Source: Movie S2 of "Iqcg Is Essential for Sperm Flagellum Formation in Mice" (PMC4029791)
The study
The authors made Iqcg knockout mice with a targeting cassette that truncates the Iqcg transcript after the fifth exon, and examined testis, epididymis, spermatozoa and other tissues with cilia to learn what the gene does.

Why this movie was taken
It is one of a pair recording live spermatozoa; this one is from a knockout male, and Movie S1 is the wild-type counterpart. The cauda epididymis was cut into small pieces in PBS and kept at 37°C for 25 min for sperm to be released; the collected sample was moved to a new dish and filmed on an inverted phase contrast microscope with a colour camera. Single panel, no fluorescent marker or stain; colours and bright or dark halos are optical and report no molecule. The paper does not identify the individual objects in the field. No clock or scale bar is printed; the real frame interval, duration and magnification are not stated. The file has 381 frames, about 235 of them distinct, so some are repeats.

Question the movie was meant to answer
What is the motility of spermatozoa from Iqcg knockout mice, and how do they look when live?

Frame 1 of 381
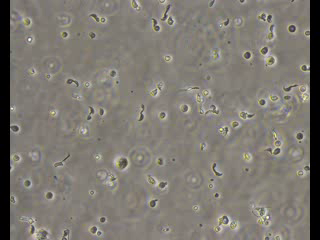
This is the content of the cauda epididymis of an Iqcg knockout male, where a mouse normally stores mature spermatozoa. Each normal sperm has a small hooked head carrying condensed DNA and a flagellum more than ten times as long. Mitochondria wrap its midpiece, and dynein motors slide the microtubule doublets of its 9+2 axoneme to bend it. IQCG binds calmodulin, and its algal relative DRC9 belongs to the nexin-dynein regulatory complex, which links doublets and helps turn sliding into bending. The test is whether germ cells with truncated Iqcg can build a working tail.

The released cells already look badly formed. Small dark curved or hooked bodies, probably sperm heads with some remaining neck or cytoplasm, end bluntly or in a short stub, and several adjoin a round body that could be retained cytoplasm or just a neighbour. No full-length flagellum is evident, though the finest tail ends could be lost at this resolution. Many separate round bodies lie among them, perhaps immature germ cells shed from the testis, residual cytoplasm or other cells. This suggests failure during spermiogenesis, when the tail is assembled and excess cytoplasm shed, although tail breakage later is possible. One frame cannot show motility.

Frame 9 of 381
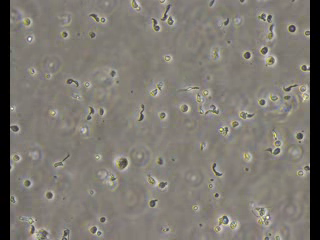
None of the hooked or curved cells swims, turns or bends during this short stretch. Each keeps its place, its curvature and its angle to any round body beside it, and even the thin stubs hold their shape.

Normal mouse sperm released from the cauda beat several times a second, throwing the head from side to side. In the wild-type companion movie most sperm change tail posture within two to four frames and many swim, so if the two films share a frame rate, eight frames should already catch a stroke. Those sperm came from the matching preparation, which makes the plain PBS a poor explanation for the stillness here. It fits cells without a working axoneme: either too little tail was built, or dynein sliding is not being converted into bends. Dead or ATP-depleted cells would look the same. With some frames repeated and the interval unknown, this is early evidence of immotility, not yet proof.

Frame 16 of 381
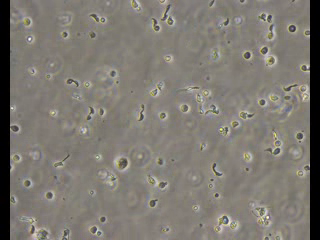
The sperm-like cells remain motionless: the curved and hooked bodies keep their bends, their stubs stay straight or curved as before, and the pairs with round bodies neither rock nor separate. The only difference is a blurred object beside the cells near the right edge. It lies outside the focal plane, shows no beating tail and is more likely drifting material than a swimmer.

The cells probably rest on the dish, because even passive drift is minimal. Adhesion alone would not explain the stillness, since a live sperm stuck by its head usually keeps whipping its tail and rocking its neck. Here no bend travels along any visible stub. That favours a missing or non-beating axoneme over cells that are merely tethered, but loss of ATP or death after release would look the same, and a very short interval could miss slow or intermittent beating.

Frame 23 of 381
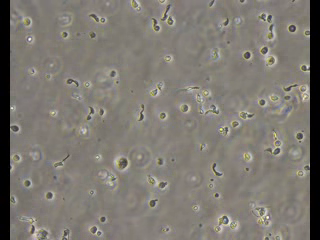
The knockout cells still show no flagellar activity. Every curved or hooked sperm-like body keeps its position and bend, including the isolated crescent-shaped cell and the one with a thin, straight stub, and no wave runs along any projection. The out-of-focus material near the right edge shifts only slightly and without rhythm, which fits slow passive drift rather than a swimmer.

What stands out is that the whole population behaves alike. A sample with partly working axonemes would usually include some cells that twitch or tremble at the neck, even if they made no headway, and none does here. Whatever stops them therefore acts on essentially all the cells, as expected if each developing spermatid lacks functional IQCG; but a preparation in which every cell had died or run out of ATP would be just as uniform. The stillness alone cannot separate an axoneme that was never built from one that is present but inactive. The short, blunt projections make failed tail assembly or tail loss the likelier reading.

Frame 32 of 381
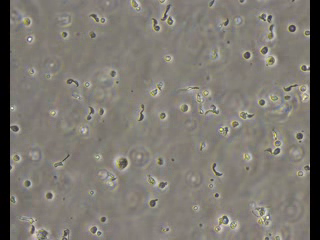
The knockout sperm-like cells remain inactive, with no beating, twitching or change of posture. The isolated crescent-shaped cell, the cell with the straight stub and the hooked cells joined to round bodies all keep their outlines and their places relative to neighbours. Only a few small or out-of-focus bodies shift very slightly and without rhythm, which needs nothing more than thermal jostling or slow fluid drift.

The stubby shape is stronger evidence than the stillness, since energy loss alone would leave a long, quiet flagellum attached, and none is plainly visible here. It is not decisive, because in the wild-type companion movie only the thicker part of the tail next to the head shows clearly and the thin outer part is often barely resolved. A thin, quiet flagellum could be missed in the same way. Whether these tails were never completed or broke off later remains open.

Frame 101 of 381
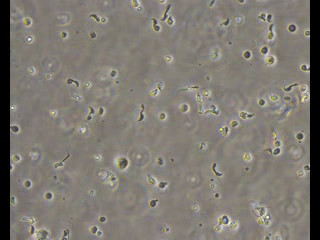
The knockout cells still generate no movement of their own over this longer interval. The crescent-shaped cell, the cell with the straight stub and the hooked cells beside round bodies keep their bends and places, with no wave or neck twitch. This makes occasional slow beating less likely, although the elapsed time is unknown.

The crescent-shaped cell now proves to have more than a blunt end: a very faint thread, about as long as its body, trails from one end and stays motionless. It is probably a thin tail or tail remnant, barely resolved, so at least some tail material can be present without beating.

What does move is mostly small and loose: granules and round bodies shift by about their own width or less, loosely in one direction, as weak flow with thermal jostling would produce. One small hooked cell near the upper edge has tilted by several degrees and shows a thin projection more clearly. Without any repeated swing, passive rolling or a slight focus change explains this better than a stroke. The other sperm-like cells are settled or stuck and show no tail that drives them.

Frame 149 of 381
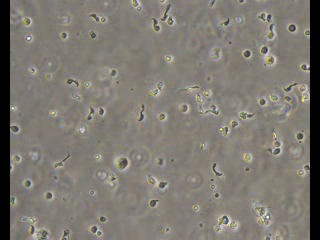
The knockout sperm-like cells still generate no movement. The crescent-shaped cell and the S-shaped cells keep the same bends and places, the crescent's faint thread lies where it did, and no wave or neck twitch appears on any projection. The cell with the straight stub has changed its tilt by only a few degrees. The small hooked cell near the upper edge has not swung back; it has turned a few degrees further the same way, with its thin projection still showing, which supports passive rolling or a focus change over a flagellar stroke.

Some small round bodies and blurred objects above the focal plane have shifted or turned, each slightly. Those that moved tend to go the same way, so weak flow probably contributes beside thermal jostling. The fixed bends are probably structural: a shape set as the head and neck formed in the spermatid, or a stiff remnant, rather than a beat stopped midway, though a rigid, ATP-depleted tail could also hold a curve.

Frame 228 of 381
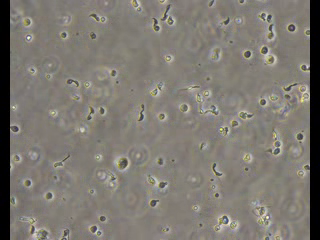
The knockout sperm-like cells still produce no beat. The crescent-shaped cell and the S-shaped cells keep their bends and places, and the crescent's faint thread carries no wave. The cell with the straight stub has tilted slowly by about four degrees, with no return stroke.

The small hooked cell near the upper edge has shifted slightly along with other loose bodies but has hardly changed its tilt, and its thin projection is still there, somewhat clearer than at first. A cell that drifts a little without turning back and forth is loosely held and carried by the fluid. If it is loose, adhesion is not what stops it, yet it goes nowhere by itself, as expected of a cell without a working tail.

Several granules and pale bodies have also shifted or turned slightly. More of them move one way than any other, so slow flow probably acts together with thermal jostling.

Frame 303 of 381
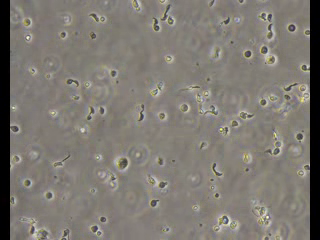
The knockout sperm-like cells still generate no beat or forward movement. The crescent-shaped cell and the S-shaped cells keep both their bends and their places, the cell with the straight stub changes tilt by only a couple of degrees, and their projections carry no wave.

One cell has turned: a hooked cell joined to a round body at the upper edge has swung upright by about ten degrees about its round partner. The swing is single and slow, unlike a beat, and the two stay together, which fits a pair rolling on the dish. The small isolated hooked cell nearby has turned only a few degrees further in the sense it has followed since early in the film, and its thin projection remains visible. That projection is probably a thin tail remnant; if so, having some tail material is not enough to propel this cell.

A few pale, rounded bodies have also turned or shifted in focus. Because bodies without a visible tail move this much, the cells' turning needs no axonemal force, though a rare, weak twitch remains possible.

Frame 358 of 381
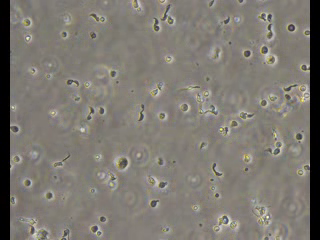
The knockout sperm-like cells remain immotile near the end of the recording. The crescent-shaped cell, the cell with the straight stub and the S-shaped cells keep their bends and places, and no wave or neck twitch appears on any projection.

The small hooked cell near the upper edge keeps nearly the same tilt, with its thin projection still in view, and the hooked cell that swung upright beside its round partner has stayed there. Neither swings back, so slow passive turning explains them better than beating. A pale body with no visible tail, near the crescent-shaped cell, also turned from a narrow to a more compact profile, and some small round bodies shifted slightly, mostly the same way. Thermal jostling with weak flow could account for all of this.

The movie therefore supports absent motility with short, missing or very thin tails. It cannot show whether the axoneme failed to assemble or was lost later; in an independent Iqcg mutant, testis sections suggested both incomplete tail formation and breakage from the head (PMC3931569).

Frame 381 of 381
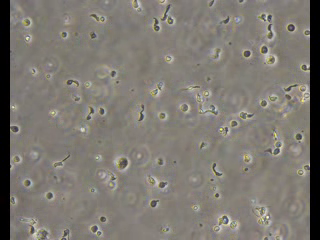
The knockout sperm-like cells end the recording as they began, without a beat or forward movement. The crescent-shaped cell and the S-shaped cells hold their bends and places to the last frame, and the cell with the straight stub has only drifted in tilt by a few degrees.

The small hooked cell near the upper edge still shows its thin projection and still goes nowhere under its own power. Over the whole film it has turned roughly ten to twenty degrees, mainly in one sense, while shifting slightly; this suggests a light cell slowly rolling or drifting, though a weak twitch cannot be ruled out. Small pale bodies without visible tails also turn, shift or fade slightly.

The population therefore appears immotile, with short, missing or very thin tails. In the wild-type companion movie many sperm beat and swim and look slender, so the defect is not explained by a method in which sperm cannot move. Energy loss or death alone would not shorten a flagellum, so a structural tail defect is the likelier cause, consistent with IQCG being needed to build or stabilise the axoneme. One field from one knockout male still needs support from more animals.

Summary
The cauda epididymis normally holds sperm whose long flagellum beats when dynein slides the doublets of a 9+2 axoneme and regulatory linkers turn that sliding into bends. In this knockout male, the released sperm-like cells are curved or hooked bodies ending bluntly, in a thin stub or, for the crescent-shaped cell, in a very faint motionless thread, mixed with many round bodies of unproven identity. From frame 1 to 381 the crescent-shaped and S-shaped cells keep their bends and places, and the cell with the straight stub changes tilt only slowly and by less than about ten degrees, with no wave or neck twitch. A small hooked cell near the upper edge turns slowly, roughly ten to twenty degrees mainly in one sense, while its thin projection becomes clearer by frame 101 and stays visible to the end. A hooked cell joined to a round body swings upright by about ten degrees between frames 228 and 303 and stays there. Small loose bodies shift slightly, often loosely in a common direction, so weak flow and thermal jostling probably explain these movements. A kymograph near the right edge shows steady bands and one body gradually becoming clearer after about frame 190, without rhythmic oscillation. Real durations are unknown.

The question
The knockout sperm-like cells show no visible motility: none swims or beats between frames 1 and 381, and frames 23, 101 and 303 show the same cells in place. In the wild-type companion movie most sperm change posture within two to four frames and many swim, so beating is easy to see with this method if the two films share a frame rate. Alive or not, the knockout cells look grossly abnormal, with short, missing or very thin tails and often a round body beside the head. The movie answers clearly for visible swimming in this field, but only partly for the cause. A rare, weak twitch in the small hooked cell is not excluded, viability was not tested, and fine tails could be unresolved, as the outer part of the tail often is even in wild type. Death or ATP loss could explain stillness but not short tails. An independent Iqcg mutant also had nonmotile sperm, mostly heads without an attached tail (PMC3931569), which supports linking the defect to the gene; more animals are still needed here.

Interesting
First, round bodies lie among the sperm-like cells throughout. They could be germ cells shed early from the testis, or residual cytoplasm, which would mean spermatid differentiation fails more broadly than in the tail. The independent mutant's epididymis also held round cells and debris (PMC3931569). Confidence is moderate; DNA staining with germ-cell and leukocyte markers, alongside testis sections, would identify them.

Second, several hooked bodies keep the same round neighbour from frame 1 to 381, even when one pair turns. This could be cytoplasm that the spermatid failed to shed, or a coiled tail, but chance adhesion is possible. Confidence is low to moderate; membrane, acrosome and tubulin staining with electron microscopy would show whether the two are continuous.

Third, the projections vary: some cells end bluntly, one has a straight stub, the small hooked cell has a thin projection and the crescent-shaped cell a faint thread about as long as its body. Tails may stop growing at different stages, or break at different points. Confidence is low; axoneme and midpiece staining, compared between elongating spermatids and caput and cauda sperm, would separate failed assembly from later loss. ATP-reactivated demembranated cells would test whether any remnant can bend.

